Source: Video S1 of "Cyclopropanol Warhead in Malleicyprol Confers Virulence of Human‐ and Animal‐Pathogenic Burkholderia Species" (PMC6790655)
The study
The authors look for the small molecules made by the bur/mal polyketide synthase gene cluster of the Burkholderia pseudomallei group, using the model bacterium B. thailandensis. They purify several related compounds and test them on cell lines and on the nematode Caenorhabditis elegans.

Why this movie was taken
It belongs to the nematode survival assays. C. elegans (strain N2 in the matching figure) is filmed with compound 1, burkholderic acid (also called malleilactone), added to the growth medium. The matching figure panel gives 50 µg/mL; the text mentions up to 100 µg/mL, so the exact dose here is unsure. A companion video shows another compound, 4a. Single greyscale panel, bright animals on a dark background; no fluorescent marker is mentioned. The printed clock runs from 00:00 to 01:16, probably minutes:seconds, about 1 s per frame. Scale bar 100 µm.

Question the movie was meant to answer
What state are the nematodes in when exposed to this compound, and do they move?

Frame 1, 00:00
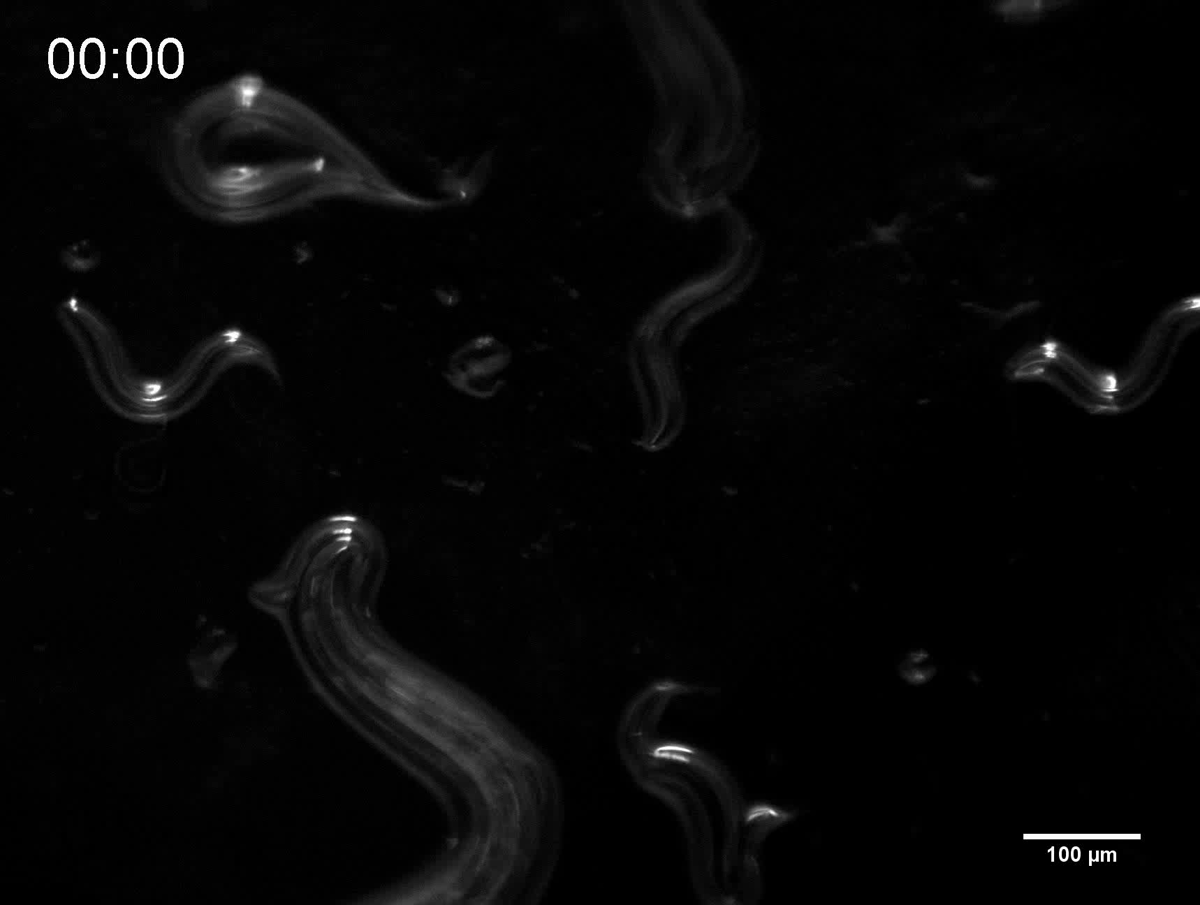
The system is a group of *C. elegans* exposed to burkholderic acid, a *Burkholderia* polyketide known from other work as a cytotoxin and virulence factor [PMC7042699]. A nematode crawls by bending: motor neurons excite body-wall muscle on one side, dorsal or ventral, while inhibiting the opposite side, and these alternating contractions work against a pressurised body and elastic cuticle. The wave then travels along the animal and pushes it forward or backward. Movement therefore tests nerves, muscle and energy supply together, and the movie asks whether that output persists under the compound.

The population seems to be of mixed age. Several slender animals about 20–30 µm wide are probably young larvae, while one about 80 µm thick is probably an adult; a few rounded bodies, roughly 30–55 µm long and unequal in shape, could be eggs or debris. The animals scatter light, so their cuticle and internal tissues appear as lengthwise lines without any label. Their outlines look smooth and intact, with no obvious rupture or collapse. Most hold S-shaped bends, one is looped back on itself and the large one is hooked at one end. These postures fit active crawling, as dead worms often lie straighter, but a paralysed worm can also stay curved. One frame cannot show whether the waves are travelling, so viability remains open.

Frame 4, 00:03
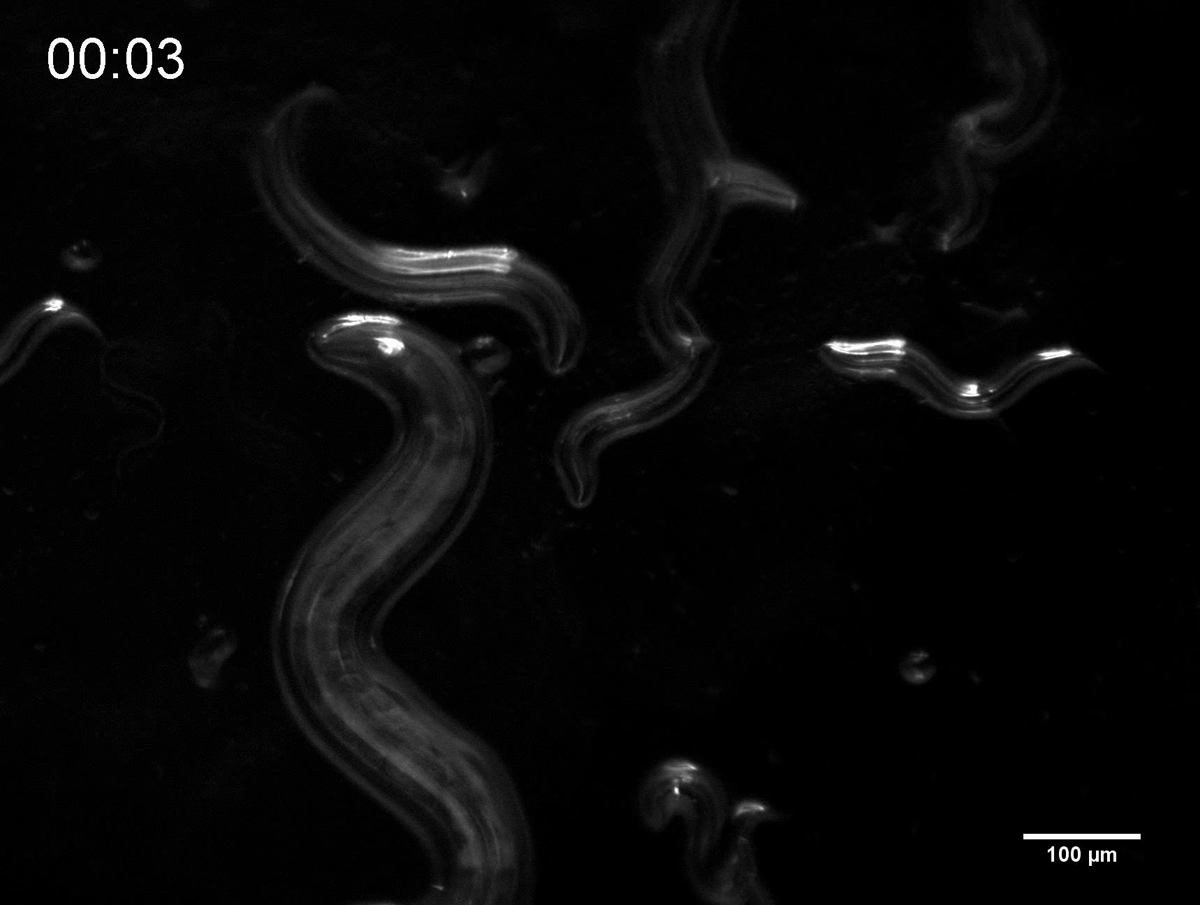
These nematodes are alive and crawling, which settles the question left open by their posture. The larva at the right travels head-first by about 155 µm in 3 s, roughly 50 µm/s, its tapered tail trailing. One body crest stays almost fixed on the substrate while the animal slides through it. The contraction wave is therefore passing from head to tail with little slip, so motor neurons, muscle and energy supply still work together.

The adult pushes forward mostly in the first 2 s, then swings its hooked anterior end out, probably a head-bending search movement. The looped animal uncoils and extends past it, another worm enters, and the left-hand larva is leaving. Near the lower edge, one animal withdraws and curls, perhaps reversing. The rounded, egg-sized bodies stay put.

Burkholderic acid has thus not paralysed these animals by this point, but exposure time is unknown, and without a control subtle slowing or later toxicity cannot be excluded.

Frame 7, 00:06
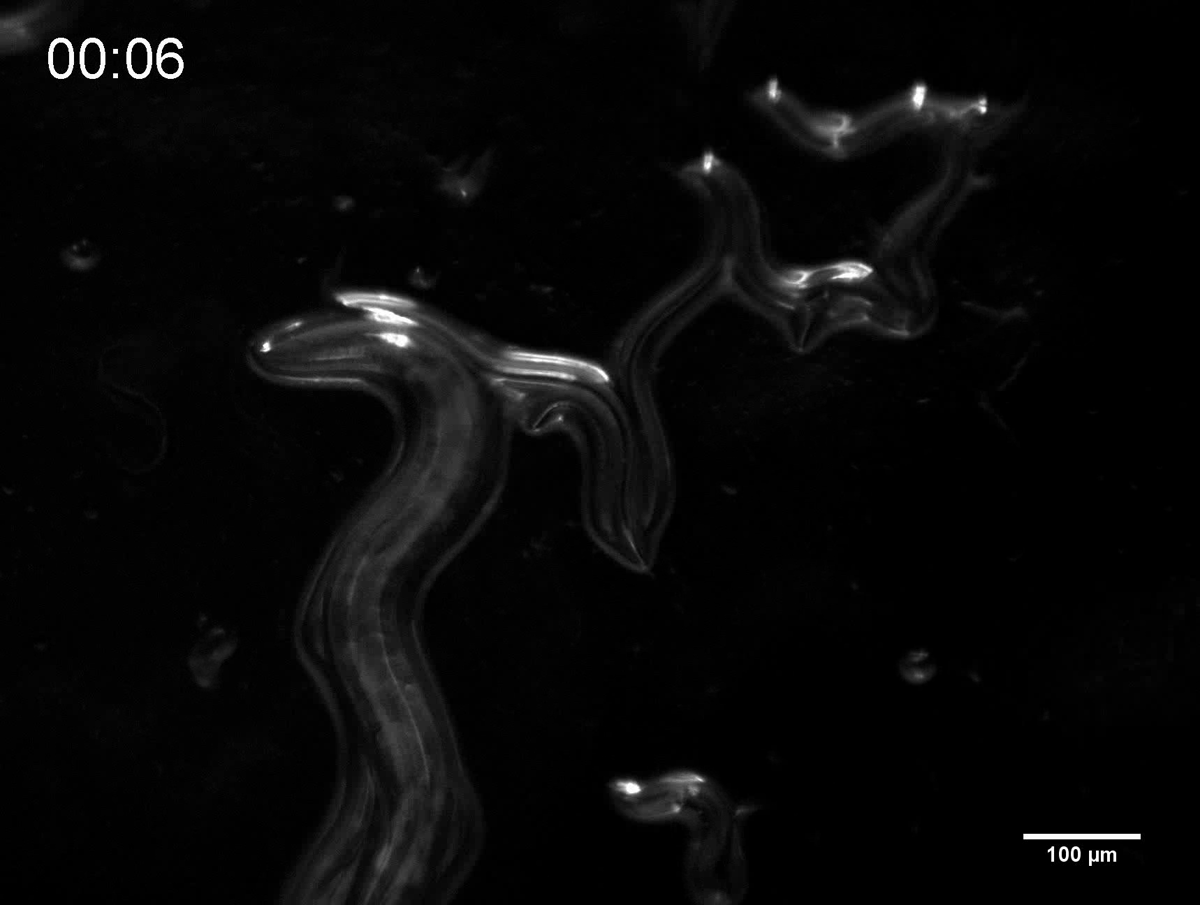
The nematodes keep crawling, and now their undulations must also work against neighbours. The medium-sized animal beside the adult's head advances about 165 µm in 3 s (roughly 55 µm/s), sliding between the adult and an oncoming worm. That worm curls its front around the newcomer into a tight hairpin, and by 00:06 the two lie flank to flank.

Outlines web across the gaps where bodies meet, so a shared water film probably pulls them together by surface tension. Touch-sensitive neurons may add to the bending. Clustering need not mean social attraction, since N2 is known to be largely solitary.

The adult's head advances in two small steps with a pause between. The curled animal near the lower edge barely changes for 2 s, then uncurls and extends its end, so its stillness was a pause, not paralysis. Another worm enters at the upper right at about 80 µm/s. Burkholderic acid has therefore not visibly blocked neuromuscular output in this group so far.

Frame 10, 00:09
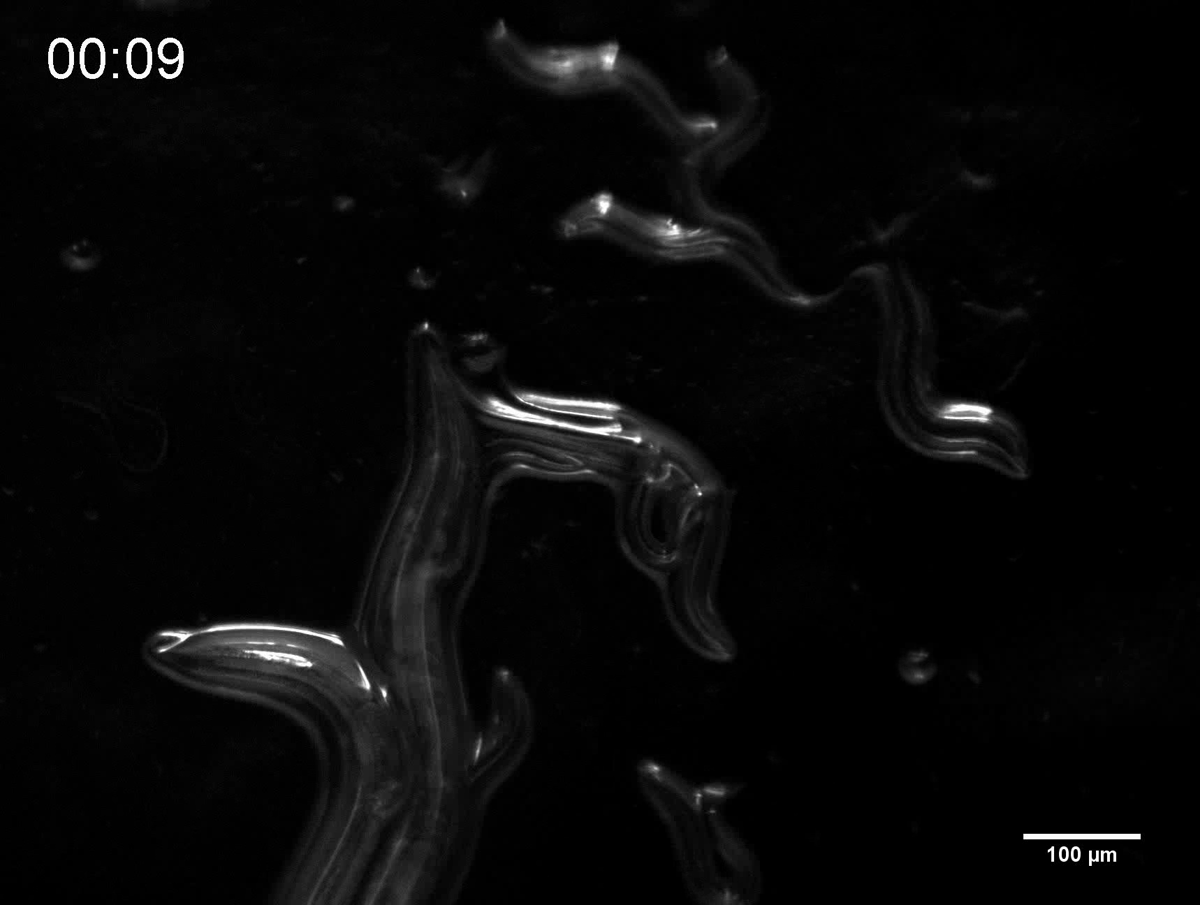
The exposed nematodes now show the other half of their locomotor repertoire: the large animal reverses. It holds its hook until about 00:07, then its head tip backs along the bend its own body had occupied, retreating roughly 140 µm in 2 s, so its front half straightens. In *C. elegans*, backing is known to require command interneurons such as AVA and the A-type motor neurons, so that circuit probably still works. Touch may be the trigger, because a second large animal pushes forward along its flank as the reversal begins, but spontaneous reversals are also common.

Farther right, two slender worms slide past each other flank to flank in opposite directions at about 60–80 µm/s and separate until only their tails are near each other. Their muscles therefore generate enough thrust to overcome any adhesion from the shared film. Beside the adult, one worm curls its end into a closed loop.

No paralysis is visible yet, though slower toxicity remains untested.

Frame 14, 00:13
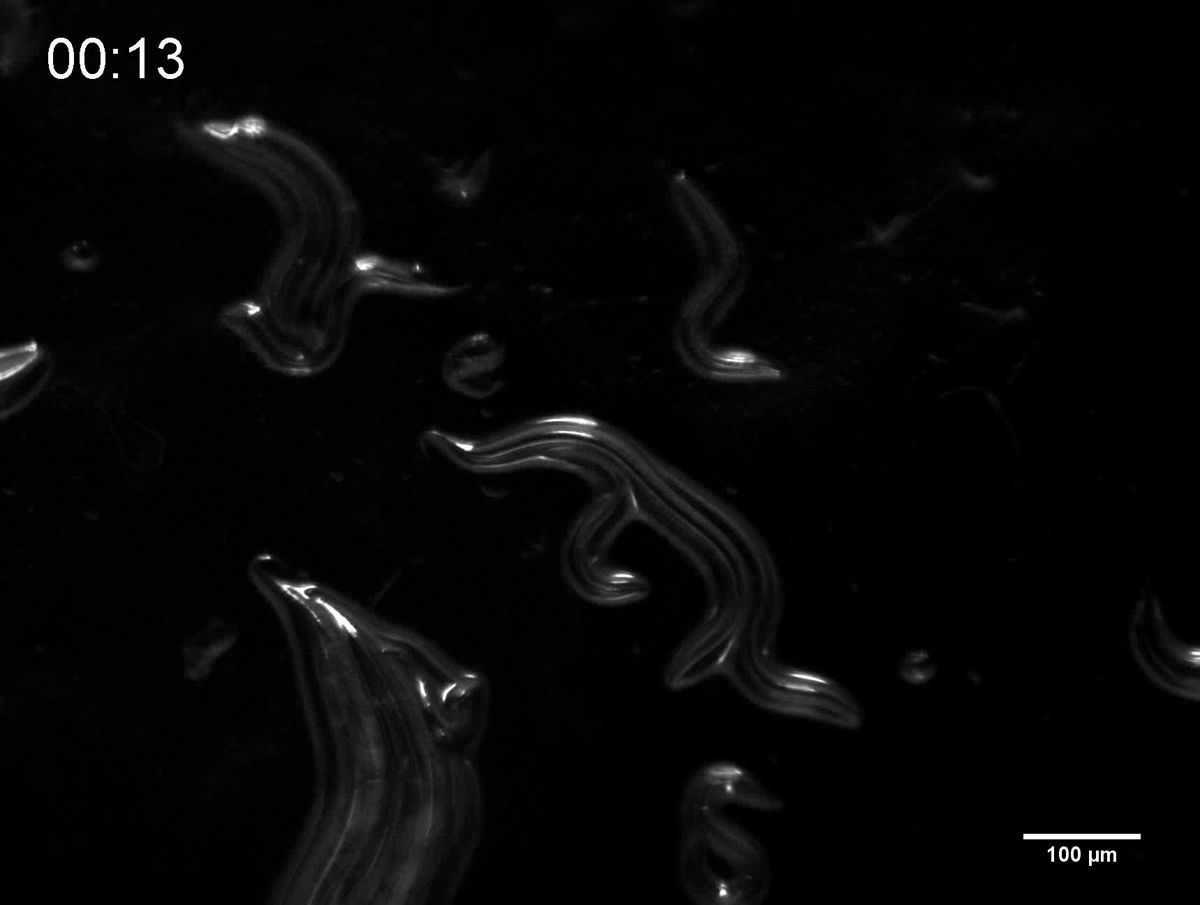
The adult's reversal proves to be sustained: its front end backs roughly 300 µm in 4 s, about 75 µm/s on average and fastest in the last second, until it lies against the second large animal. This strengthens the case that its backward motor circuit and muscles can still work together for several seconds. As its tip leaves the paired worms at 00:12, a fine strand stretches briefly between them and is gone by 00:13, probably a thinning liquid bridge, which supports the shared-film explanation for clustering. The second large animal edges forward, pauses, then draws its bent front end back toward this neighbour, either actively or partly pulled by it.

The paired worms open their tight loop and extend a curled end. Another slender worm crawls about 75 µm/s and meets what looks like one thick animal arriving from above; two tips lie side by side at its front at 00:11, so it is a bundle of at least two slender worms crawling flank to flank. The animal at the lower edge rebends in place, so little travel does not mean paralysis. Burkholderic acid still shows no visible block of movement.

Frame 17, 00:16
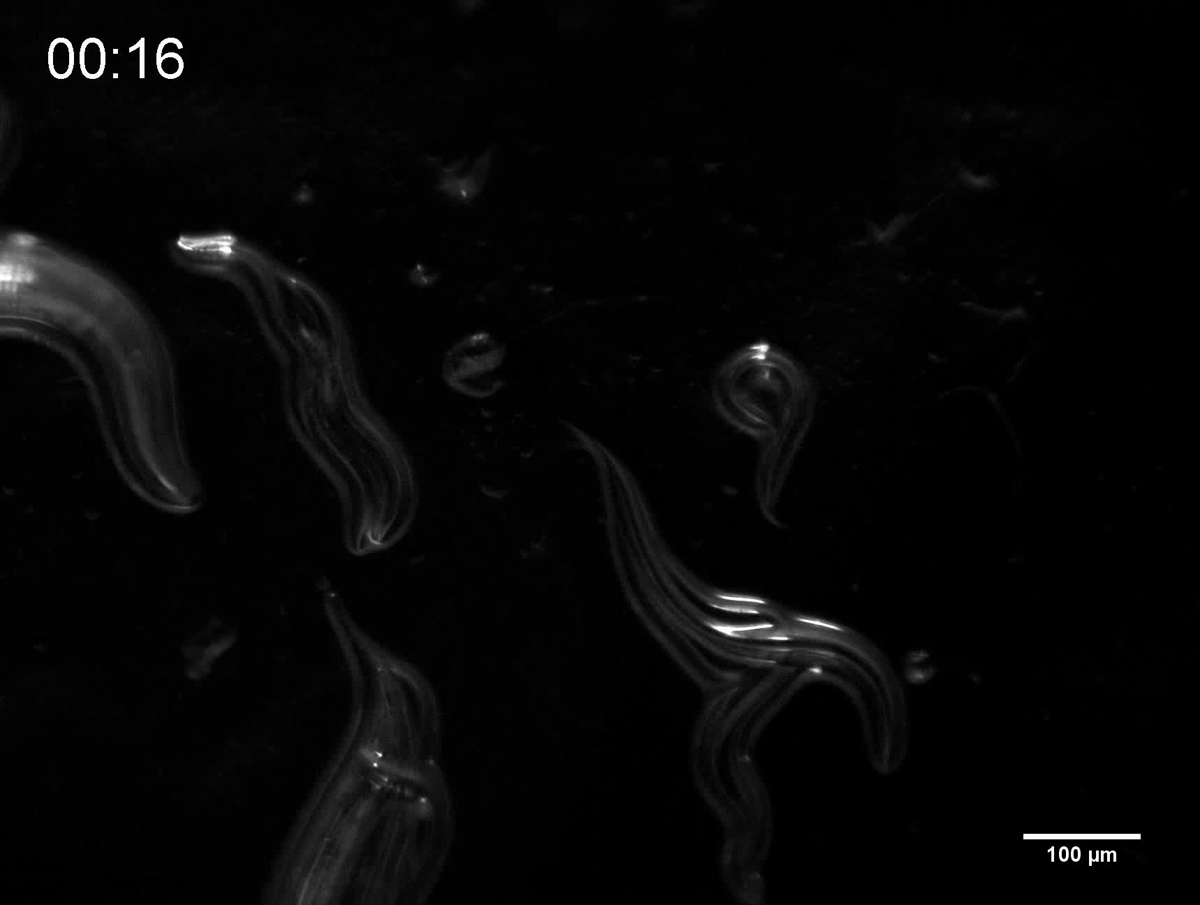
These nematodes now show steering as well as travel. The lone slender worm withdraws from its blunter end, its tapered end leading at roughly 60 µm/s, then curls that blunt end into a tight loop by 00:16. If the tapered end is the tail, this is probably a reversal followed by the start of an omega turn, which in *C. elegans* needs a deep bend biased to one side, so the command circuit and muscles can still produce it.

A thick animal, probably an adult, enters at the left. Its exposed end swings sharply around between 00:14 and 00:15, then advances about 120 µm in the next second. The first adult keeps backing along its large neighbour.

The lower-edge animal uncurls, touches the central group at 00:14 and joins it, confirming it was not paralysed. At upper left, worms with splayed ends settle flank to flank with matching bends, perhaps because contact and the shared film align them. Burkholderic acid has still not visibly blocked movement.

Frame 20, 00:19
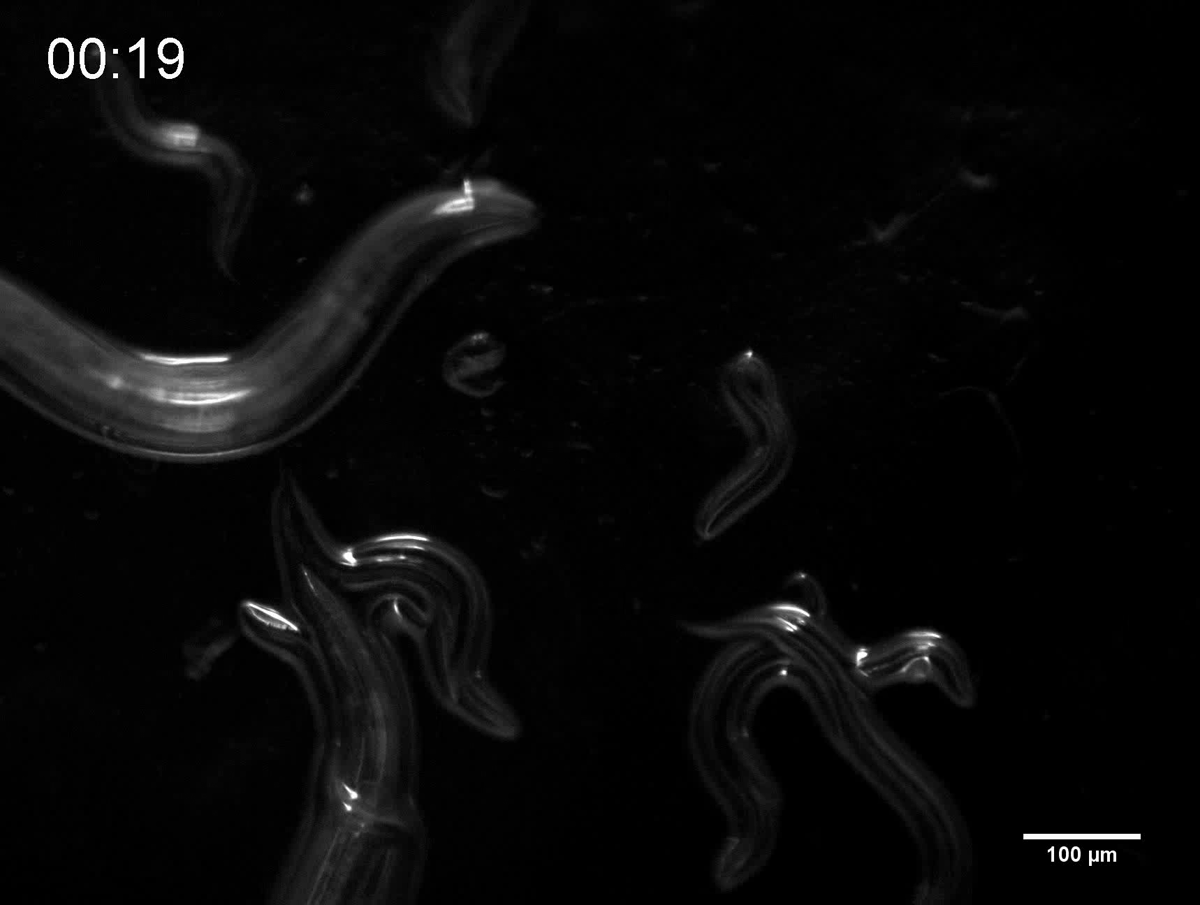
The thick nematode at the left now makes the strongest crawl so far, so its nerves and muscles can still drive a full-sized body at speed. Its leading end advances about 400 µm in 3 s, roughly 140 µm/s, while the main trough stays nearly fixed and the body slides through it. Body-wall muscle is therefore passing a bending wave backward with little slip.

At 00:17 its tip presses against the paired slender worms as they slide apart. One crawls away at the upper left with its pointed tail trailing; the other enters the lower cluster and curls. Contact did not trap them.

The lone worm opens its loop into a tight fold, its blunt end sliding back past its tapered half. This supports the omega turn proposed earlier, though the body has not fully straightened. In the right-hand cluster one worm crawls outward while another end emerges and arches around an egg-sized body. Burkholderic acid still shows no visible paralysis.

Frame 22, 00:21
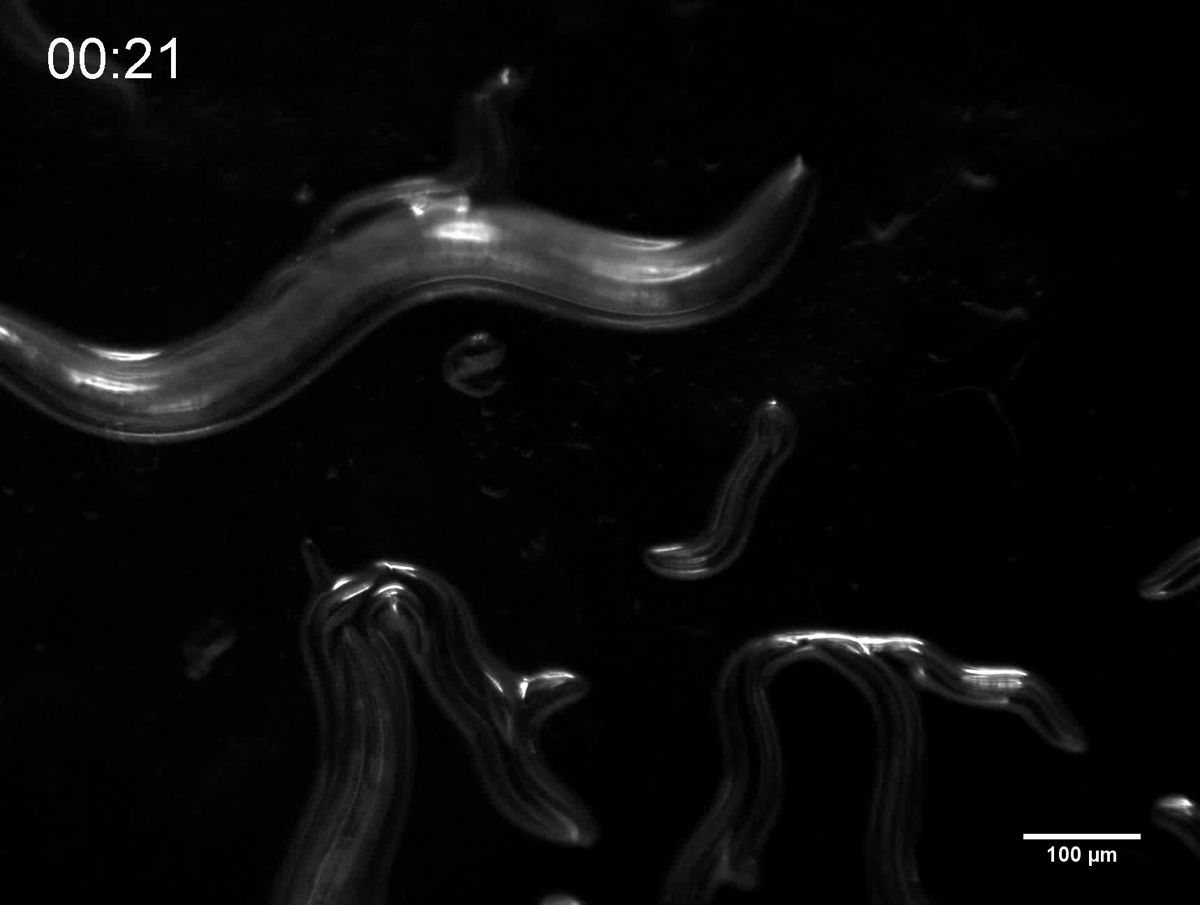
The thick nematode keeps up its fast crawl and shows how the bending wave starts: its head swings one way by 00:20 and back by 00:21, the tip moving about 145 and then 175 µm. The new trough lies almost where the tip had been a second earlier, so the body follows the path set by the head. In *C. elegans*, stretch feedback through B-type motor neurons is known to pass bends backward this way [PMC8560089], so that coupling probably still works.

A slender worm from above meets its back and bends along it, its far end still free, perhaps held there by the shared film. The folded lone worm pushes its blunt end out and starts a new bend while its other half stays doubled over, so an omega turn is under way but not finished.

The right-hand worm crawls outward at about 55 µm/s. As its arch flattens it slides over the rounded body it had curved around, which bulges beneath its flank and is then largely hidden. A larva can evidently press against such an object and keep advancing. No paralysis is visible.

